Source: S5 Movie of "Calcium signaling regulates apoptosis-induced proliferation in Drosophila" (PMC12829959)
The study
The authors work with "undead" tissue in larval eye imaginal discs. ey-Gal4 drives the cell-death gene hid together with p35, which blocks effector caspases but not the initiator caspase Dronc, so cells start the death programme without dying. They ask whether calcium signalling takes part in the resulting tissue growth.

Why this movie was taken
It shows an undead disc (ey>hid,p35, "EHP") that also expresses RNAi against dronc; its comparison is an undead disc with control Luciferase RNAi (a separate movie). The cytosolic calcium sensor GCaMP6s (UAS transgene, brighter when calcium rises) is shown in false colour, apparently dark blue for low and green or warmer for high signal; no colour key is visible. Third-instar disc, dissected and filmed ex vivo in saline, one confocal layer, single panel. Stated timing: 600 frames at 1 s intervals, 10 min. No clock, label or scale bar is visible in the frames supplied.

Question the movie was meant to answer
What does the calcium signal do over time in an undead disc when dronc is knocked down, and where?

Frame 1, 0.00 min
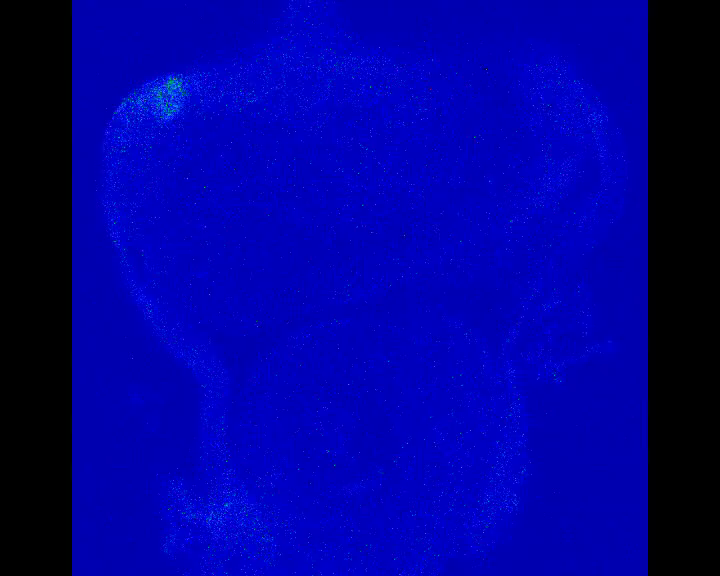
This is a larval eye-antennal disc, an epithelial sac with a columnar layer beneath thin peripodial cells. The large lobe is the eye disc, the nub on its outer edge is probably the optic stalk, which marks the posterior side, and the rounded lobe with concentric folds is the antennal disc. In the ey-Gal4 cells, Hid removes Diap1's restraint on the initiator caspase Dronc, while p35 blocks the effector caspases, so the cells survive. Earlier work showed that undead cells use Dronc to activate the oxidase Duox; the resulting reactive oxygen attracts hemocytes and promotes JNK signalling, so the tissue overgrows (PMC9754590). Calcium could fit in here because Duox has calcium-binding EF hands. In wing discs, IP3 receptors release calcium from the ER, gap junctions pass the signal between cells, and SERCA refills the store (PMC4980486). Knocking down dronc asks whether calcium activity in undead tissue needs this caspase.

At the start, most of the epithelium is at low GCaMP6s signal, including the broad centre of the eye lobe and the antennal lobe. One compact patch at the eye lobe's margin, to one side of the stalk, is clearly higher, and its signal grades into the neighbouring edge. It may be a group of cells with raised calcium or simply more sensor; other margins are only faintly brighter. A single frame cannot tell whether the patch is a transient, a spreading wave or a steady elevation.

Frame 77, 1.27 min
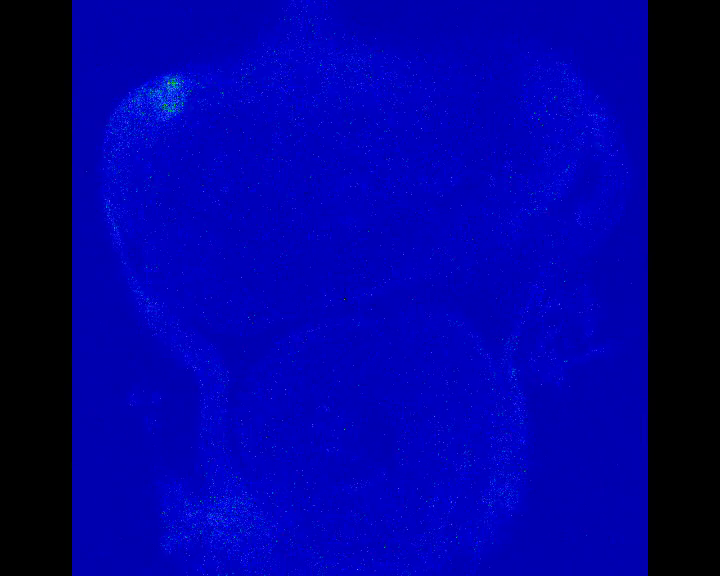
The epithelium stays quiet: the marginal patch keeps its raised GCaMP6s signal for more than a minute, and no wave leaves it. Its outline and the graded shoulder along the adjoining edge hold their place, while the grainy brightness inside only flickers. This argues against the patch being one brief calcium spike. In wing discs, such spikes usually rise and decay within tens of seconds as SERCA refills the ER. Here the cells may hold calcium high through continued entry or release that offsets pumping, as stressed or damaged cells can, or they may simply carry more sensor; baseline GCaMP6s cannot separate these.

The broad centre and the rounded lobe remain low, with no visible flash or cell-to-cell spread, although very short events could fall between the frames compared. Sparse activity would fit a need for Dronc upstream of calcium signalling, but that inference rests on the Luciferase RNAi control.

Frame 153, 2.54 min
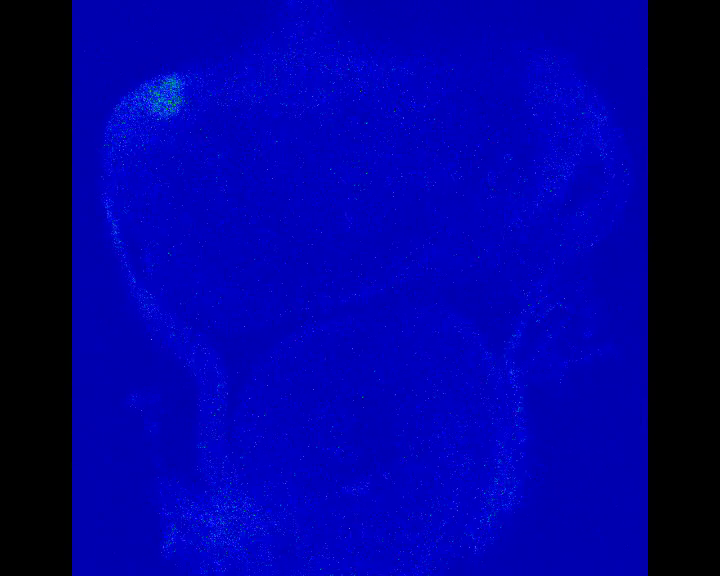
The disc's calcium state did not visibly change: the marginal patch has now held its raised GCaMP6s signal for about two and a half minutes, with no clear dip, spread or new patch elsewhere. That makes slow repeated spiking, with a full fall between rises, less likely and favours a stable difference between these cells and their neighbours, either a sustained calcium load or simply more sensor.

The patch keeps an abrupt border toward the quiet centre. If its cells do hold high calcium, they are not setting off a detectable rise across that border. Gap junctions may be closed there, as high calcium can cause in other cells, or IP3 may be too low in the neighbours to trigger ER release. Equally, the border could mark a fold or an expression boundary. The persistent patch means that dronc knockdown does not leave the sensor signal uniformly low, though whether any calcium rise here is Dronc-independent remains open.

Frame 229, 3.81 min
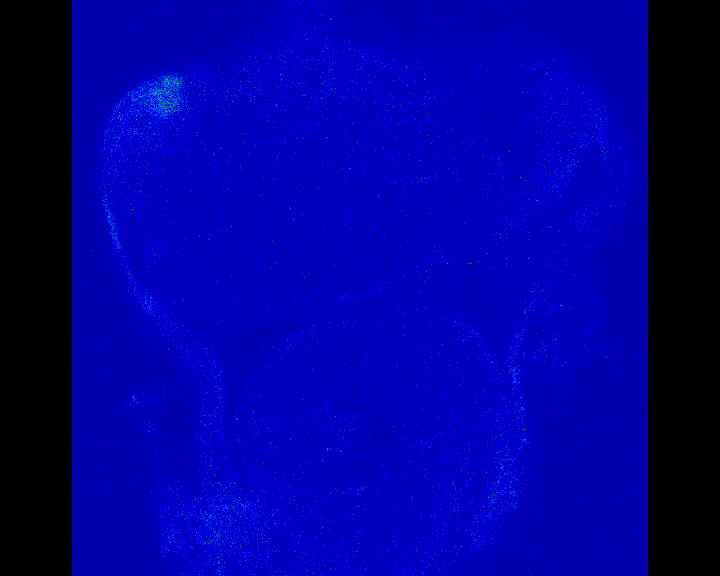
The disc stays in the same calcium state. The marginal patch still has the highest GCaMP6s signal after almost four minutes, with no lasting dip, and the broad centre and rounded lobe remain low, with no wave or new active group of cells. The sensor itself is not masking a fall: GCaMP6s releases calcium within seconds, so if these cells do hold raised calcium, they must be sustaining it, with entry or ER release balancing removal by SERCA and plasma-membrane pumps. Unequal sensor level would look just as steady.

The thin strip of cells along the neighbouring edge has slowly become brighter since the first minute. A climb this gradual, with the eye lobe's margin also creeping outward, probably reflects the epithelium settling through the imaged plane; a slow calcium rise there is possible, but a spike or wave would be faster. The continued quiet elsewhere fits low signalling when Dronc is reduced, although this disc alone cannot show that the knockdown caused it.

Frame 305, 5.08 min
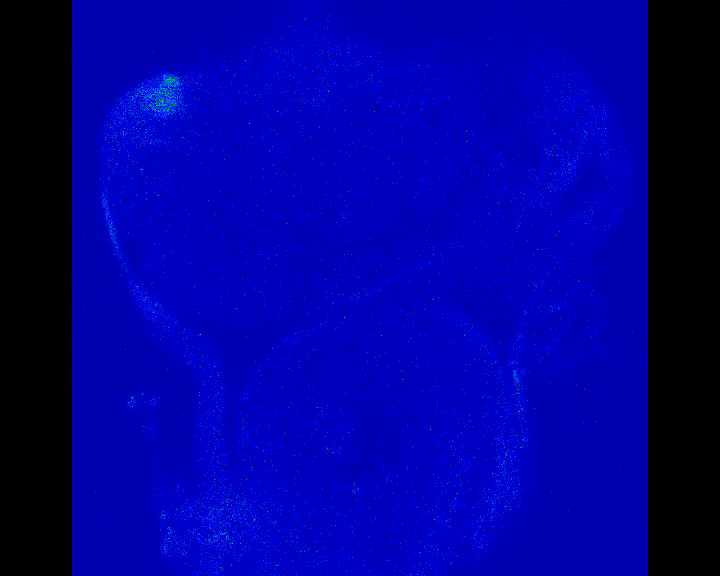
A few cells at the eye lobe's margin, on the far side of the stalk from the bright patch, have fired one brief local calcium transient. Their GCaMP6s signal begins to lift at about 3.8 min, jumps within about two seconds near 3.9 min, holds for several seconds and is back at its starting level by about 4.1 min. The surrounding margin stays level and the responding cells do not move, so a real calcium rise explains this better than tissue shifting through the plane. Its speed fits release from the ER through IP3 receptors followed by removal through pumps. It does not recruit the neighbours: too little IP3 may have crossed the gap junctions, or the neighbouring cells were not excitable. Undead tissue with reduced Dronc can therefore still produce a calcium transient, although residual Dronc may remain.

The marginal patch keeps its raised signal throughout, slightly higher if anything, which argues against a falling calcium load or progressive bleaching. The study's ey-Gal4 and ey>p35 discs, which lack Hid, also carry a bright patch at the eye margin to one side of the stalk. The patch is therefore probably a normal feature of this tissue, such as strong sensor expression or resting calcium, and need not mean undead signalling or injury.

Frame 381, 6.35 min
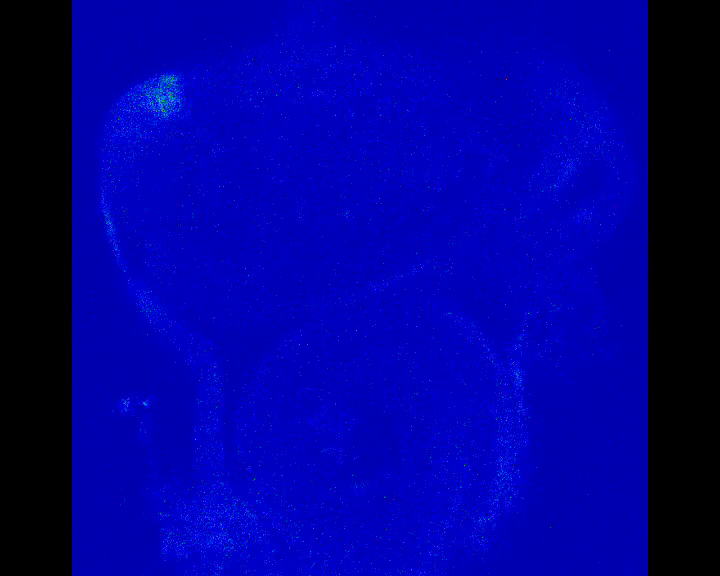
The disc's calcium state has not visibly changed. The marginal patch still carries the highest GCaMP6s signal after more than six minutes, with its border toward the quiet centre in the same place, and its brightness varies only within its earlier flicker. The thin strip along the neighbouring edge is just as steady. The faint line where the large lobe meets the rounded lobe looks clearer now, but it also came and went during the interval, so a fold shifting slightly in the plane explains it better than a calcium rise.

The bathing medium also matters for the quiet elsewhere. In cultured wing discs, tissue-wide calcium waves often depend on factors in added fly extract, so a disc in plain saline may show few waves whatever its genotype. If the Luciferase RNAi disc was filmed in the same saline, greater activity there would point to Dronc rather than to missing stimulus.

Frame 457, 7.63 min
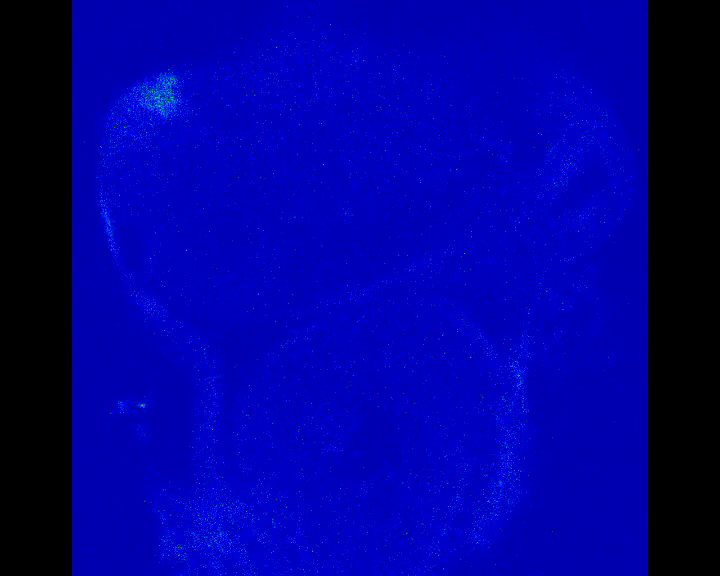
The epithelium remains quiet, and the marginal patch keeps its raised GCaMP6s signal past seven and a half minutes, with the same brightness and width and the same border toward the quiet centre. Its shoulder does not advance, so neither calcium nor IP3 appears to be spreading into those cells. In injured wing discs, calcium waves travel at roughly 0.8 µm per second, take minutes to cross the disc and keep each cell raised for minutes (PMC4980486), so even such a slow wave should have shown as a moving front by now. The eye lobe's two sides have crept apart by only 1–2% of its width while the antennal lobe stays put, so the sac is probably relaxing or flattening slightly in the saline.

The knockdown acts below Hid, so these cells should still make Hid and lose Diap1 function, and RNAi can leave some Dronc behind. Neither is needed to explain the patch, because the ey-Gal4 and ey>p35 discs carry a similar patch without Hid. What dronc knockdown would have to explain is the quiet of the rest of the tissue.

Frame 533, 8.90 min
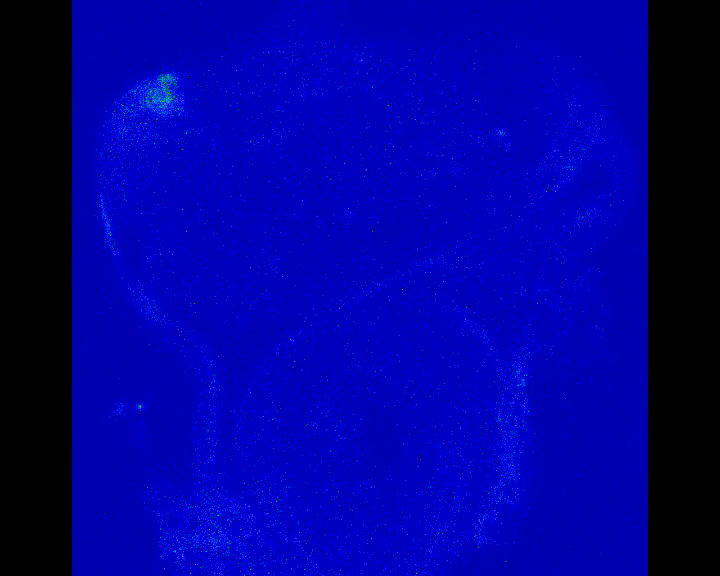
The disc stays mostly quiet, but a small focus, about the size of one or a few cells, has become visible in the eye lobe on the far side from the marginal patch. It grows beside a pair of faint spots that were already present, starts to brighten at about 7.7 min, takes roughly 40 s to reach most of its brightness and stays visible, with some flicker, without spreading. As it brightens it also shifts by about its own width. ER release in a single cell would usually rise within seconds, so this slow climb with movement fits a brighter cell, cell cluster or fragment moving into the plane better than a calcium spike. It lies at the edge of a field of faint spots; similar spots form a regular array in the ey-Gal4 disc, so they are probably photoreceptor clusters. A slow local calcium rise remains possible.

The marginal patch keeps its raised GCaMP6s signal, and its shoulder does not extend farther along the margin. Even if the new focus is real calcium activity, it is isolated and starts no wave under dronc knockdown.

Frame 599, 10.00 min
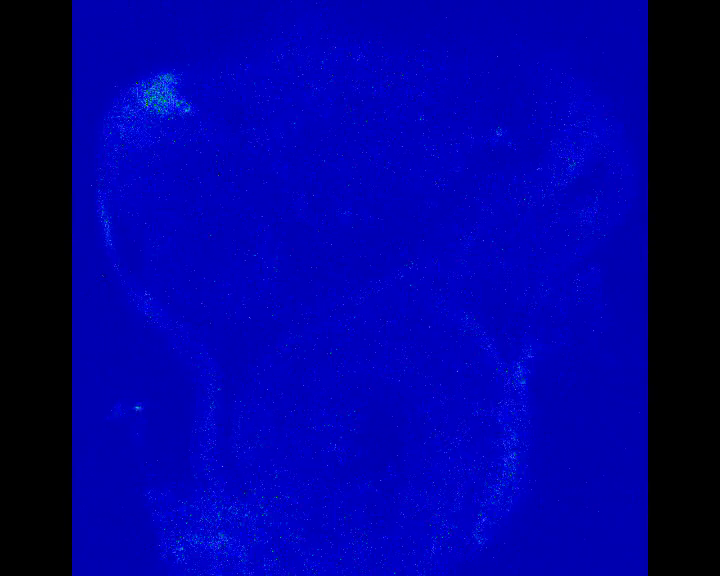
One cell, or a few, on the inner border of the marginal patch may have just raised calcium. A small GCaMP6s-bright extension appears at the patch's corner toward the quiet centre at about 9.9 min, within one or two seconds, and keeps brightening slightly over the remaining seven seconds or so. The rest of the patch stays in place, so whole-disc drift is a poor explanation. The onset is fast enough for ER release in a neighbour, perhaps triggered by IP3 through gap junctions, but a bright cell or process sliding into the plane could look the same. Because the movie ends here, its duration and any spread are unknown. If real, it is the first sign that this border is not fully closed to signalling.

The far focus dimmed and partly returned without spreading. Overall, this dronc-knockdown disc showed one persistent patch, one brief local transient at about 4 min, two less certain local events and no wave. The Luciferase RNAi undead disc, by contrast, has many bright cells along its margin and inside, with repeated local changes. That contrast fits Dronc promoting calcium activity, although it compares one disc with one disc.

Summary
In undead eye disc cells, Hid frees Dronc from Diap1 while p35 blocks effector caspases, so the cells survive. In earlier work, Dronc then activated Duox, whose reactive oxygen attracts hemocytes and promotes JNK signalling and growth (PMC9754590). Calcium could act in this loop through Duox's EF hands. Cytosolic calcium reflects ER release and entry, offset by SERCA and membrane pumps.

With dronc knocked down, most of the eye-antennal epithelium kept a low GCaMP6s signal for 10 min. One group of cells at the eye lobe's margin, beside the probable optic stalk, stayed brighter throughout, with flicker but no collapse, broadening or travelling wave. A few cells at the margin across the stalk fired one transient of about 16 s at 3.8–4.1 min. A focus of about one or a few cells brightened gradually from 7.7 min, moved by about its own width, dimmed and partly returned. A small extension appeared abruptly at the patch's inner border at about 9.9 min and lasted to the end. The thin marginal strip brightened slowly until about 5 min and then faded slightly, while the eye lobe widened by about 2%, so slow changes probably reflect tissue moving through the plane.

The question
The movie answers this largely for this one disc. The GCaMP6s signal stays low across the broad centre and the antennal lobe and persistently higher in one marginal patch, as the frames at 0.00, 2.54, 5.08, 7.63 and 10.00 min show. No wave occurs. The clearest dynamic event is the brief transient at about 4 min; the far focus and the late extension are less certain. The Luciferase RNAi undead disc is clearly more active: about a fifth of its field stands well above background, against about 1% here, and it shows several times more local events. This fits a requirement for Dronc in calcium activity, but it compares single discs, and sensor level, imaging plane and settings could contribute. The patch should not be counted as undead signalling, because discs without Hid have a similar one.

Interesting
1. A bright patch sits at the eye margin to one side of the stalk in the ey-Gal4 and ey>p35 discs as well as here. It is therefore probably a normal regional feature, either stronger sensor expression or higher resting calcium, and needs neither Hid, injury nor residual Dronc. I am fairly confident that it is not specific to undead tissue, but not which of the two it is. A co-expressed red reporter and calcium chelation would separate them.

2. Two local events suggest that excitability survives the knockdown: the transient at about 4 min, which did not recruit its neighbours, and the extension at 9.9 min, perhaps IP3 crossing gap junctions. I am fairly confident in the first, because its surroundings stayed level, and less so in the second, because movement into the plane could look the same. Longer volumetric imaging, with IP3 receptor or innexin knockdown, would test them.

3. Small bright bodies lie just outside the disc, beside the narrow strip of tissue flanking the antennal lobe. They are faint at the start, clearer at 5.08 min, brightest near 8 min, and have shifted by 7.63 and 10.00 min. They could be shed disc cells, or hemocytes holding disc debris or autofluorescing. I am fairly sure they are there, but not what they are. Hemocyte markers and ey-Gal4 lineage tracing would identify them.

